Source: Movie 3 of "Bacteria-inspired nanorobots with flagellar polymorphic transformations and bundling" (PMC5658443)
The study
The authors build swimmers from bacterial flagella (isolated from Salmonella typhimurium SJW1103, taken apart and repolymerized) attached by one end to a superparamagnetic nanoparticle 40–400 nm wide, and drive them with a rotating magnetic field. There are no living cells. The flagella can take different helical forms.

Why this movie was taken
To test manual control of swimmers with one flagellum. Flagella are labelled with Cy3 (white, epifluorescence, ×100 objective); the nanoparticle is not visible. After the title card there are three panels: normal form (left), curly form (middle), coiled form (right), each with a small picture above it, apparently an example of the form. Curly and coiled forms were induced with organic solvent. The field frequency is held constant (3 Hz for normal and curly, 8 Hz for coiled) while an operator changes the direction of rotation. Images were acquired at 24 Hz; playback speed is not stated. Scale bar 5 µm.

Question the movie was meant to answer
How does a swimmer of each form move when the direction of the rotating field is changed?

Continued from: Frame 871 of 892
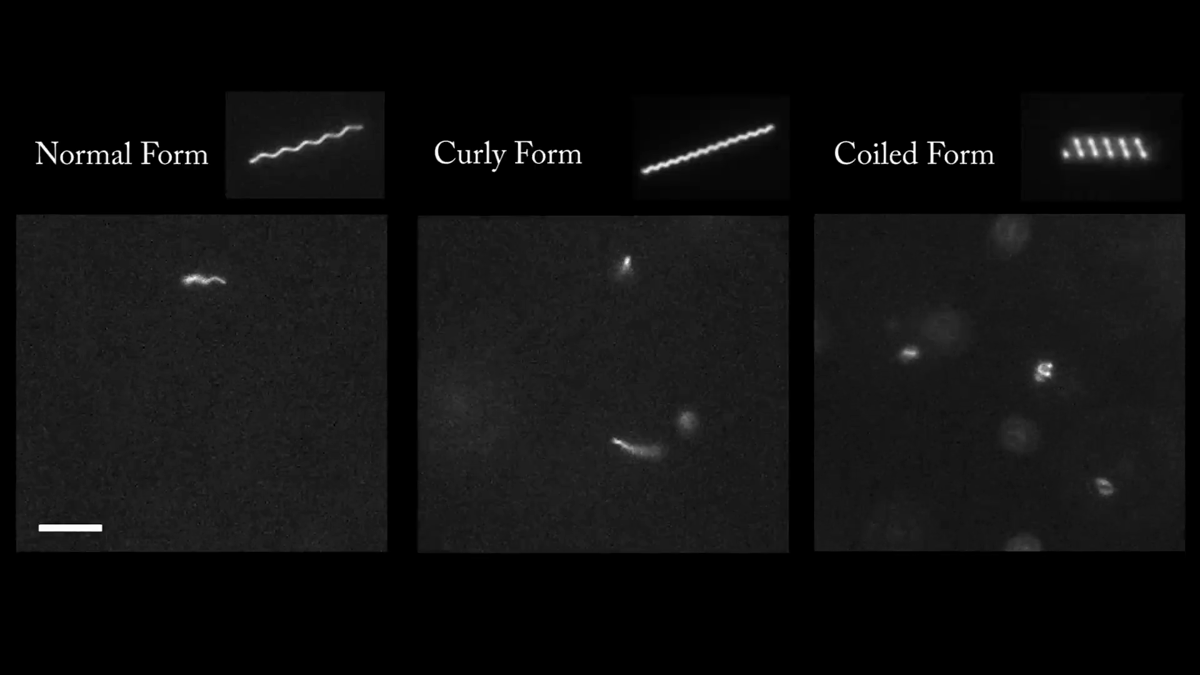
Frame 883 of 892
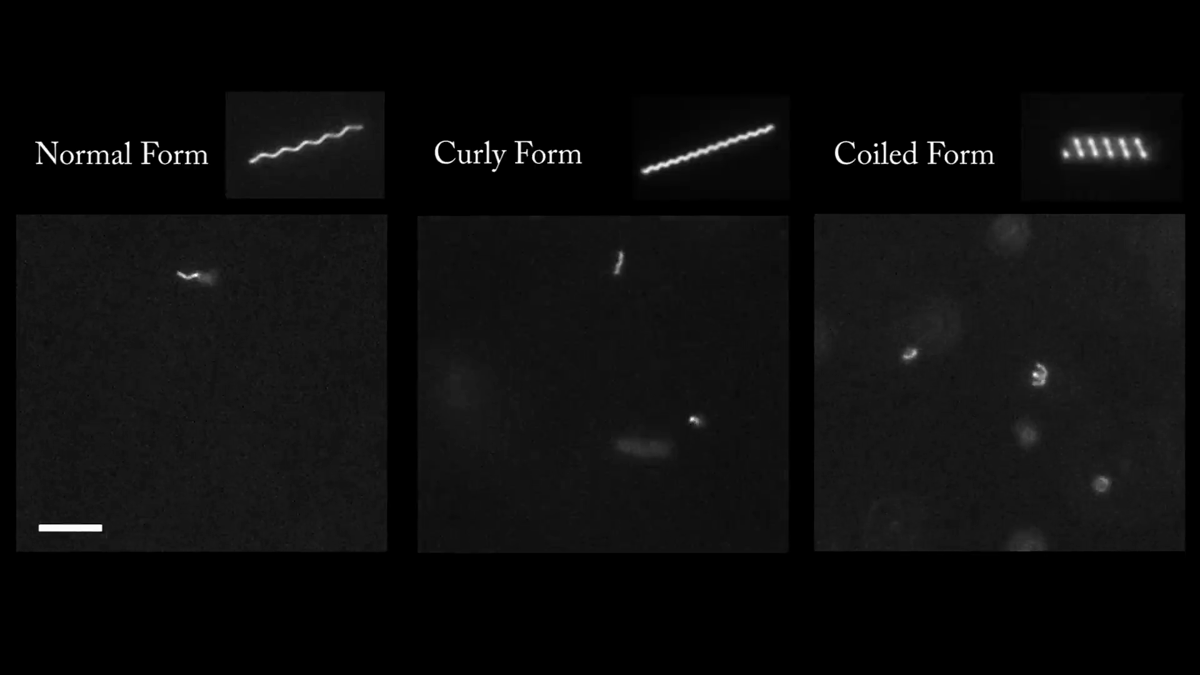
The curly filament gives a sign of rolling: its slight bow sags one way, flips, and sags back over about eight frames. A rigid, slightly bent helix rolling about its long axis fits this better than bending, and the pace is close to the nine to ten frames the normal helix takes per turn, though one cycle is weak evidence that it follows the 3 Hz field. The filament also swings back about 10° toward its earlier heading, so its recent tilt was temporary, and its sharp trailing end fades until it is evenly blurred, so it is probably levelling just outside the focal plane. Its advance of about 0.5 µm is no more than its short neighbour's shift in the same direction, so drift could account for it.

The normal filament still swims along its held heading, gaining about 0.5 µm; its trailing end now blurs, so its rocking through depth continues.

The coiled swimmer shifts about 0.5 µm, its turns regrouping between spots and arcs. A blurred coil below moves as far in another direction, so this short step says little about its new course.

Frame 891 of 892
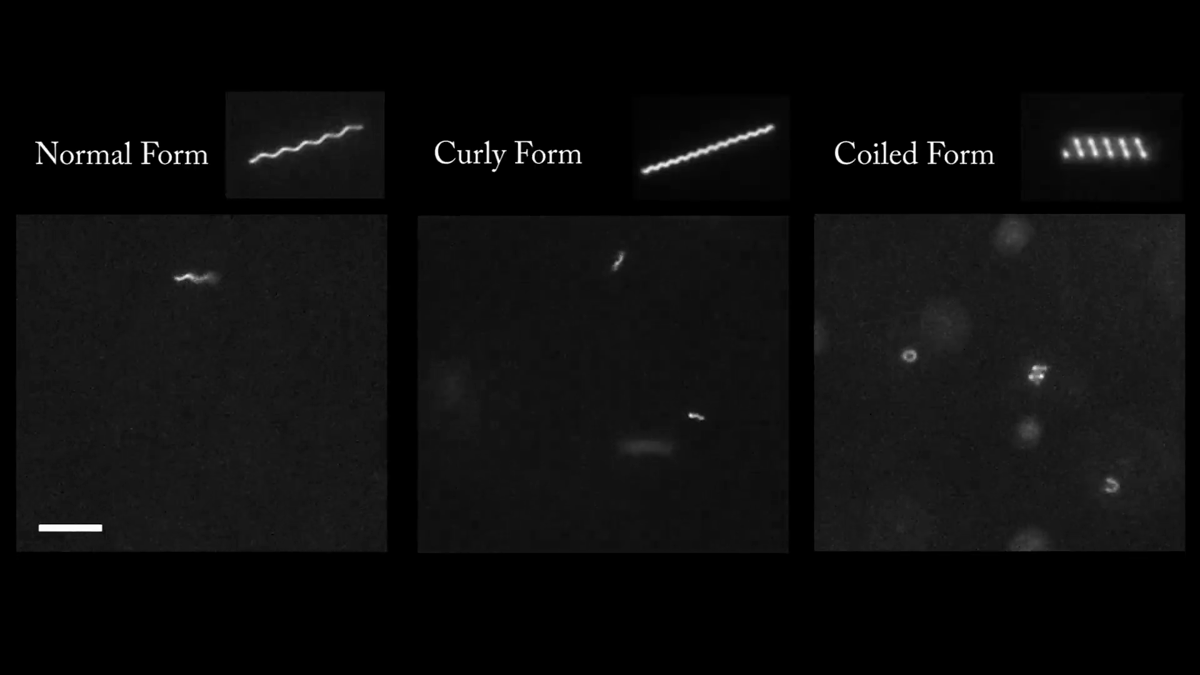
The three helices keep their forms, but none travels far enough over these last eight frames to show propulsion or a new turn. The normal filament gains only about 0.2 µm along its held heading, while its blurred trailing waves re-emerge as it levels. The curly filament shifts a similar distance and levels by about 5°, ending on nearly the heading it had before its last rocking. It is too blurred to show another clean bow cycle. Its short neighbour tips into the plane nearly parallel to it, but the upper helix swings back and forth separately, so thermal tumbling still fits. The coiled swimmer barely moves as its arcs regroup into stacked bands, while a neighbouring coil shifts about 0.8 µm and opens from ring to hook.

Across the movie, all three forms turned and swam on. The normal and curly forms each took one corner, and the coiled form took three, its stack swinging round at each so that its path traces three sides of a square and part of the fourth. Corners this near to right angles fit deliberate steering, though without a readout of the field the cause remains an inference.

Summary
Each swimmer is a flagellin helix whose cellular motor has been replaced by a magnetic particle. The rotating field torques the particle, and viscous drag on the turning helix yields thrust. After the title card, all three forms moved lengthwise (by frame 197) and kept their helical shapes throughout. In the normal form the rolling is visible: its waves run backward, opposite to its travel, once every nine to ten frames.

The normal filament swam about 13 µm one way, paused around frames 505–541, turned about 70–75° by frame 585, then swam about 9 µm on its new axis. The curly filament swam about 14 µm, swung through depth by about 80° between frames 611 and 697, levelled by 725, then swam about 8 µm further, rocking but holding that course. The coiled swimmer turned three times, near frames 281–303, 519–585 and 741–777, and overtook a neighbour near frame 531. Its path has three sides of about 7–9 µm and part of a fourth. Some neighbours stayed put or moved differently, so drift alone cannot explain the travel. I cite frames because playback speed is not stated.

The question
All three forms swing onto a new axis and then swim along it. The normal form turns once (541–585) and swims on to 891. The curly form turns once, by swinging through depth (611–725), then advances on the new heading. The coiled form takes three corners; at each its stack of turns rotates with its path, so it was swung round rather than backed up under reversed rotation. These near right-angle corners match the square pattern in which the authors say they steered the swimmers. The field direction is not displayed, so response delay, accuracy and cause cannot be established, and out-of-plane swimming goes unmeasured.

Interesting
First, no filament visibly switches form during driving or turning. Mechanical torque can select among forms [PMC3605589], so solvent may hold the subunit mix, or the torque may stay below the switching threshold. I am confident of the lasting shapes, not the cause. Raising field strength or frequency while measuring pitch in each solvent would test this.

Second, the normal helix gains roughly 0.3 µm per observed turn, about a fifth of its 1.7 µm wavelength. If the coil follows 8 Hz on the same clock, it gains about 0.13–0.16 µm per turn, least in distance but a similar fraction of its roughly 0.7 µm pitch. Slip relative to pitch may therefore be alike. Confidence is high for the normal roll and low for the coil, whose turns are undersampled. High-speed imaging of length-matched filaments at one frequency would test it.

Third, short curly helices reorient widely and mostly out of step with the long filament. Thermal tumbling would suggest that filament length stabilises heading; differently attached particles are an alternative. Confidence is low to moderate. Imaging labelled particles, with the field on and off, across filament lengths would decide.

